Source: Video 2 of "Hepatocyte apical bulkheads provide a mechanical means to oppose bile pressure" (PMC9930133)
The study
The authors work on mouse hepatocytes, which form narrow tubular lumina called bile canaliculi (BC) between the apical membranes of neighbouring cells. Apical bulkheads are extensions of the apical membrane that cross the lumen and connect opposing cells. The authors study the mechanics of these structures.

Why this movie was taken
It belongs to the microinjection experiments, in which fluid is injected into a BC to raise luminal pressure acutely. Hepatoblasts from E13.5 wild-type (C57BL/6JOlaHsd) embryos were differentiated in vitro into hepatocytes and used 3-4 days after plating. The injected fluid is 5 mM Tris, 0.1 mM EDTA, pH 7.6, delivered at room temperature in continuous flow through a glass needle with an opening of about 600 nm. Single-panel live brightfield, 40x air objective, no fluorescent marker. Stated acquisition is 10 Hz, played at real speed; the printed clock runs from -1 to 10 sec. No scale bar is visible in the first and last frames.

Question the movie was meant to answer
How do the BC, its apical membrane and its bulkheads respond, if at all, when fluid is injected into the lumen?

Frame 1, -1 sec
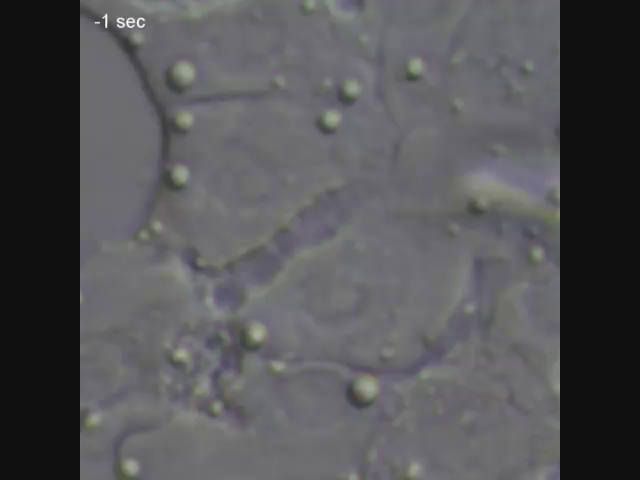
Two neighbouring hepatocytes have built a bile canaliculus between them, seen here as an elongated band running obliquely between their cell bodies. Each cell contributes apical membrane to the tube wall. In hepatocytes generally, tight junctions seal the lumen, transporters pump bile salts and other solutes into it and water follows by osmosis, while cortical actomyosin beneath the apical membrane resists the resulting pressure.

The lumen is tubular and moderately narrow before injection, with no sign of ballooning. Its borders are scalloped, and faint partitions divide it into compartments along its length. These are probably apical bulkheads, which would tie the opposing walls together and hold them in at intervals, although brightfield without a membrane marker cannot prove that they cross the whole lumen. The surrounding cells look intact and flat, with refractile round inclusions that are probably lipid droplets and a faint nucleus in the cell below the canaliculus.

The blurred, tapered object among the cells beyond one end of the canaliculus is probably the injection needle. Injected fluid should raise luminal pressure within seconds, faster than cells could remodel much by new synthesis, so the test is mainly mechanical: whether the walls stretch, and whether the bulkheads hold, deform or give way.

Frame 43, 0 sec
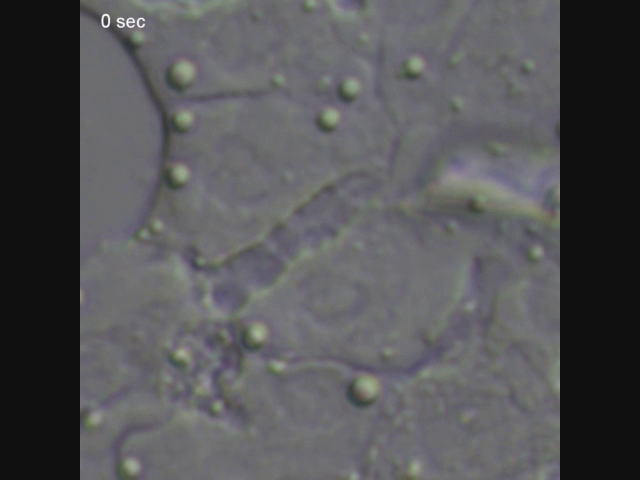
The canaliculus is beginning to fill under pressure. The needle closes in within the first few tenths of a second, and the lumen then widens steadily. The widening is clearest in the compartments away from the needle, by roughly 10 to 15 percent, as the two apical walls move apart. The needle-side end, barely distinguishable before, takes on a rounded, clearly bounded outline, although a sharper image and the needle pressing on the cells could account for part of that.

The partitions, probably bulkheads, respond differently. The one near the middle of the lumen stays nearly straight and must lengthen as the walls it joins separate. Its neighbour on the needle side, a thinner and fainter partition, bows progressively toward the needle, as expected of a flexible sheet that is being loaded. Bowing toward the needle is not what a simple push of incoming fluid on a sealed wall would give. The load may instead come from the separating walls pulling on its ends, or from fluid passing around it into the compartments behind. In earlier work on such lumina, bulkheads never closed the lumen completely (PMC8329733).

The nuclei and lipid droplets of the bordering cells hardly move relative to each other within each cell, so the deformation is mostly local to the lumen.

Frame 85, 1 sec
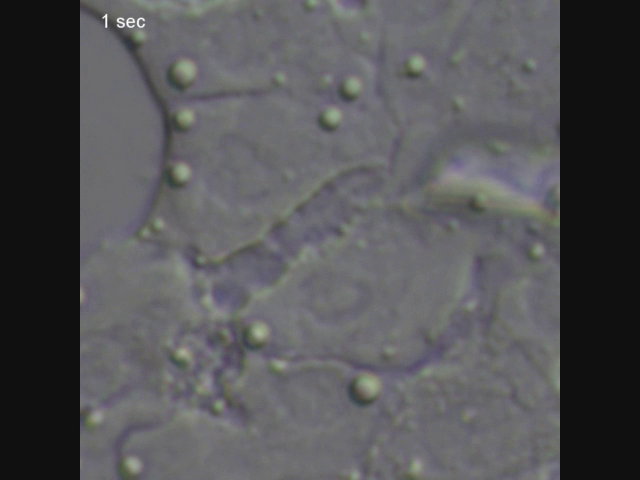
One probable bulkhead now fails. At about 0.5 sec the thin partition that had bowed toward the needle fades and disappears within about a tenth to a fifth of a second, and the two compartments it separated become one. The neighbouring mid-lumen partition keeps its contrast through the same moment, so a focus shift is unlikely. So abrupt a loss after progressive bowing favours mechanical rupture or detachment from a wall, rather than slow disassembly. Brightfield cannot show which, and the structure was faint, so this is probable rather than certain.

The lumen does not bulge suddenly where the partition was lost, so neighbouring bulkheads and the cortex probably take up its load. Elsewhere filling continues gradually. The compartments away from the needle widen by about another 5 percent and the surviving mid-lumen partition lengthens with them, while the needle-side half hardly changes in width. This suggests pressure is passing along the tube rather than being held at the needle end.

The lower hepatocyte's apical surface becomes more sharply scalloped along the needle-side half, as if membrane were bulging between closely spaced anchor points, either bulkhead bases or stiffer patches of actomyosin cortex. The bordering cells and their nuclei stay intact.

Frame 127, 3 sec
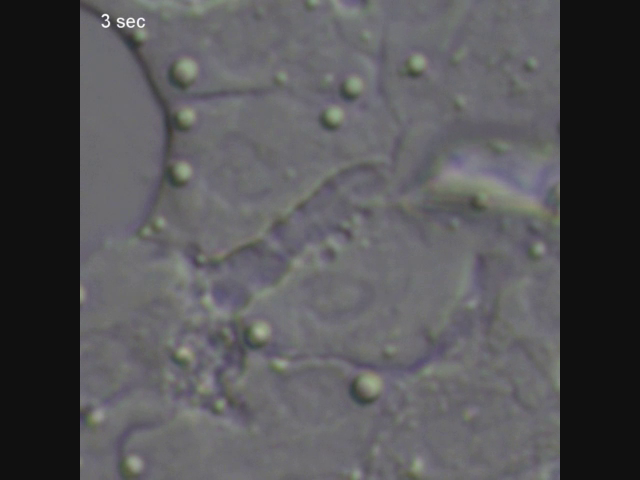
The lower hepatocyte's apical surface is now yielding locally, while the canaliculus as a whole hardly widens. The shallow scallops along its middle stretch deepen over about a second. By 3 sec several have become small rounded pockets reaching into the cytoplasm, the clearest about halfway along this wall.

They are probably inward blebs: luminal pressure pushing apical membrane into the cell where the actomyosin cortex is weak or has detached, between stiffer anchor points. Their appearance within a second or two, in a row along the pressurised wall, favours mechanical herniation over slower vesicle trafficking. Brightfield cannot show whether each pocket still opens into the lumen or has pinched off as a vesicle.

The opposite wall stays smooth and nearly stationary, and the rounded far compartments remain separated by indentations, so bulkheads there are probably still holding. No partition visibly snaps. The two cells' apical surfaces therefore respond differently, perhaps because their cortex or bulkhead attachments differ.

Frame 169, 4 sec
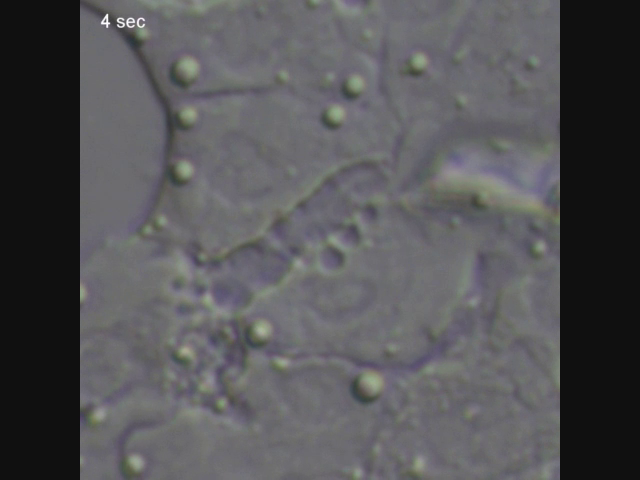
The lower hepatocyte's apical membrane is now ballooning into its cytoplasm. Over about a second its pockets grow steadily into at least three rounded blebs in a row, the largest about halfway along the wall. They look like the lumen inside, unlike the refractile lipid droplets, so they are probably fluid-filled. Rounding suggests membrane under pressure that is no longer shaped by its cortex, while the stiffer wall between blebs holds its position. Whether their necks remain open is still unclear.

Smaller pockets also appear beyond the far end of the canaliculus, in the adjoining cell. Pressure has therefore probably travelled the full length of the tube, so the partitions may slow fluid but do not seal off compartments.

The tube itself barely widens, and the upper wall stays smooth. A cross-partition near the middle and the indentations between far compartments persist, consistent with bulkheads still holding. The extra volume seems to go into blebs, which may relieve some load on the bulkheads.

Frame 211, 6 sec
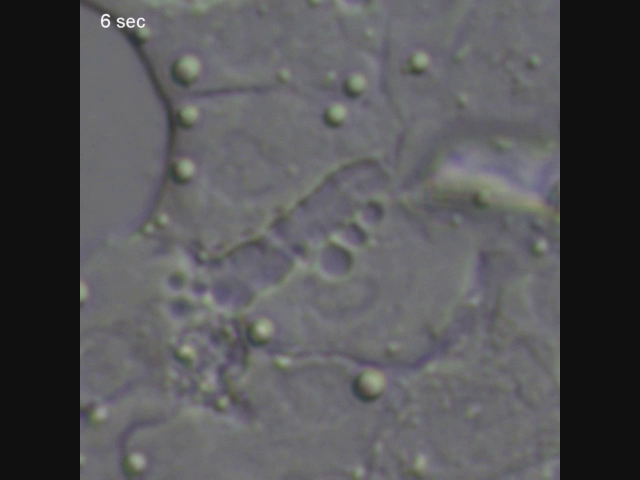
The apical blebs are still being inflated, while the canaliculus keeps its width. All three in the lower hepatocyte enlarge smoothly, the middle-wall bleb most, until it lies close to the nucleus without clearly displacing it. The pockets beyond the far end also grow into distinct round profiles, which strengthens the case that pressure reaches that end.

Continued growth suggests the blebs are still fed from the lumen. The injected buffer is very dilute, so a sealed vesicle filled mainly with it should lose water to the cytoplasm and shrink. The necks are therefore probably open, though they are not resolved. Because a bilayer stretches by only a few percent before rupturing, extra membrane probably flows in from apical folds or microvilli. A larger bleb also needs less pressure for a given membrane tension, which could favour the biggest one.

The blebs stay separate, and the mid-lumen partition and far indentations persist. These bulkhead-like structures still appear to hold, while the membrane between stiffer sites yields.

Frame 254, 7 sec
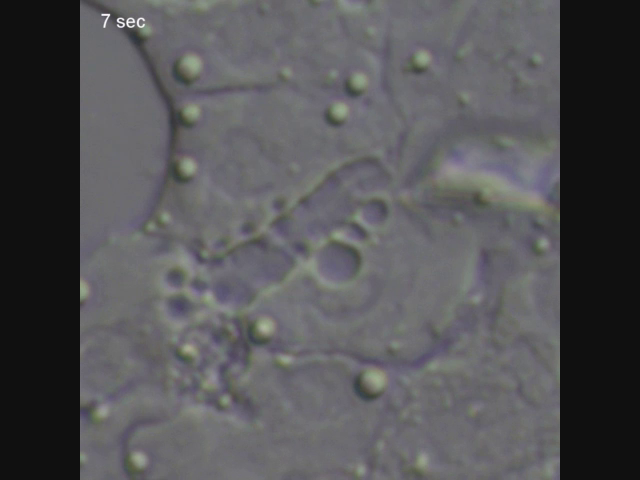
The herniation is becoming dominated by one bleb while also spreading to the other cell. The mid-wall bleb in the lower hepatocyte widens steadily by about a third, which would more than double its volume if it is roughly spherical. Its edge now reaches the nuclear outline, either indenting the nucleus or overlapping it at another depth. The bleb nearest the needle grows only slightly, and the one between them flattens. That bleb may be squeezed by its neighbours or losing fluid back through the lumen to the larger bleb, as expected if larger blebs inflate at lower pressure.

The upper hepatocyte now yields too: small round pockets, barely detectable at 6 sec, become distinct along its apical wall. The earlier contrast between the two cells is therefore one of timing and extent, not a fixed resistance.

The canaliculus keeps its width, and the mid-lumen partition and far indentations persist. Membrane between the stiffer sites is still giving way before these probable bulkheads do.

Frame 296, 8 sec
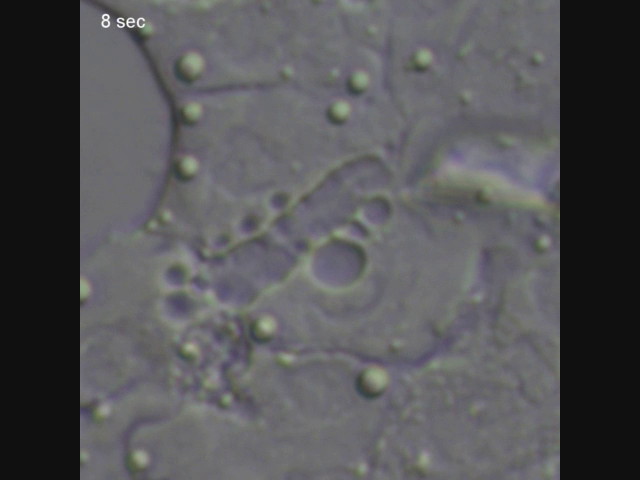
The blebs keep taking up the injected fluid, and the upper hepatocyte's apical membrane now clearly shares in it. Its two main pockets swell steadily into rounded blebs, and a smaller third, nearer the far end, enlarges more slowly. The mid-wall bleb in the lower cell widens by nearly another fifth. This is a smaller fractional gain than before, but a roughly steady inflow would produce it, because each increase in diameter costs more volume as a sphere grows.

The growing bleb now also shifts the lower cell's nucleus: the nuclear border on the side away from the bleb moves toward the basal side while the cell's own basal edge stays put. Overlap in depth alone would not move that border, so the bleb is probably pushing on the nucleus.

The bleb between the two larger ones in the lower cell flattens further. Small blebs elsewhere still expand, so drainage into the largest bleb cannot be a general rule; squeezing by its neighbours is the likelier explanation, perhaps with some local fluid loss. Local cortical strength and membrane supply probably matter as much as bleb size.

The canaliculus still does not visibly widen, and the mid-lumen partition and far indentations remain, so these surviving probable bulkheads are apparently still holding while pressure finds weak patches in both cells.

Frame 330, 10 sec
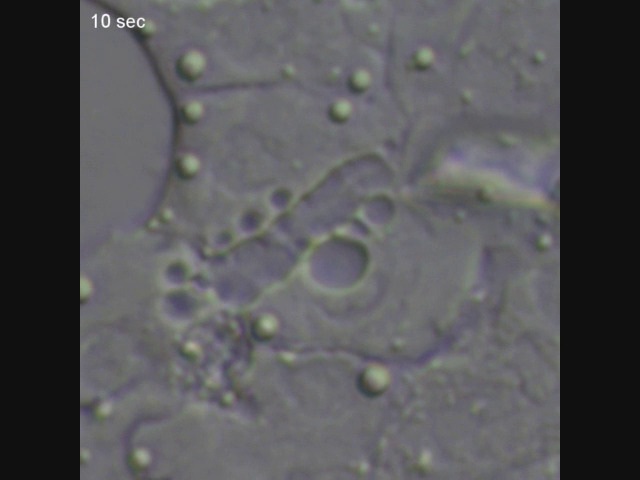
The apical blebs continue to fill without a new phase, and no bleb visibly bursts or retracts by the end of the recording. The mid-wall bleb in the lower hepatocyte widens gradually by about a tenth, or roughly a third more volume if it keeps its shape. That is close to what steady inflow would give, so the slower widening need not mean that the membrane supply is running out. Its growth pushes the far border of the nucleus a little farther, leaving the nuclear outline crescent-shaped beneath it. The upper hepatocyte's blebs also enlarge slightly, while the far-end group and the flattened bleb hardly change.

The canaliculus keeps its width and its scalloped far end, and the mid-lumen partition still crosses it, now clearly longer than before injection. Bulkhead-like structures therefore fared differently over these ten seconds: one thin partition was probably lost within the first second and a half of recording, before any bleb formed, while another stretched and lasted to the end. With the surviving supports in place, the bare apical membrane herniates into the cells while the tube keeps its shape. Weak or detached cortex remains the likely cause, but testing it would need actin and membrane markers, which could also show whether the necks are open and the bulkheads intact.

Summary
Two hepatocytes share a bile canaliculus, a tube lined by both apical membranes and probably crossed by bulkheads. Normally, osmotic secretion fills such tubes and cortical actomyosin resists the pressure. At -1 sec the lumen is narrow, scalloped and partitioned. As injection starts, its walls move apart. Away from the needle it gains about a quarter to a third in width over the movie, most of it before 3 sec; the needle-side half gains only about a tenth. A mid-lumen partition lengthens with the walls, while a thinner neighbour bows and, at about 0.5 sec, abruptly disappears, merging two compartments.

From 1 to 3 sec the lower cell's scallops deepen into pockets. By 4 sec these are a row of rounded inward blebs, and others appear beyond the far end. From 6 to 7 sec the mid-wall bleb comes to dominate and the upper cell begins to bleb. Blebs in both cells enlarge until 10 sec, and none visibly bursts or retracts. The largest pushes on the lower cell's nucleus. After about 4 sec the tube nearly keeps its width, so much of the later volume probably enters the blebs. Weak or detached cortex is the likely cause.

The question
For the canaliculus and its apical membrane the answer is fairly clear: the lumen widens moderately (mostly -1 to 3 sec), then the membrane herniates into the bordering cells as growing blebs (3, 4, 7 and 10 sec) instead of the whole tube ballooning.

For bulkheads the movie gives a partial answer. One thin partition bows from about -0.5 to 0.4 sec and is lost within about a tenth to a fifth of a second, so it probably ruptured or detached. The mid-lumen partition stretches by roughly a quarter to a third and lasts to 10 sec. This fits structures under load with different limits, and other work describes bulkheads as load-bearing elements that raise the pressure a canaliculus can hold (PMC10481669). The lost partition was faint, no membrane or actin marker shows how it failed, pressure was not measured, and there is no uninjected control.

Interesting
1. The lost partition bowed toward the needle, and the lumen did not jump in width when it vanished. Perhaps wall separation pulled on it, or fluid had already passed around it, since bulkheads do not close the lumen completely (PMC8329733). The later dominant bleb arose close to where it met the lower wall, which may be chance or may mean its loss left that wall less supported. Fast imaging of LifeAct and a membrane marker during injection would show where bulkheads break and whether blebs start beside broken ones.

2. The lower cell blebs by 3 sec, whereas the upper cell's blebs become distinct only around 7 sec, and one bleb outgrows its neighbours while the adjacent one flattens. The patterns are clear; cortical strength, membrane supply, squeezing or lower inflation pressure in larger blebs are guesses. A model of inward blebs in endothelial cells predicts such competition, with large vacuoles winning over small ones (PMC9944300). Mild actin or myosin inhibition, and injected fluorescent dextran with bleaching of single blebs, would test these. Repeating this with isotonic buffer would test whether the dilute fluid contributes.

3. The largest bleb moves the far border of the nucleus while the cell's basal edge stays still, so a canalicular pressure surge probably can displace or deform the nucleus. Three-dimensional imaging would confirm it. Longer recording after the pressure is released would show whether blebs retract or pinch off as vacuoles, a possible route for bile into hepatocytes during obstruction.

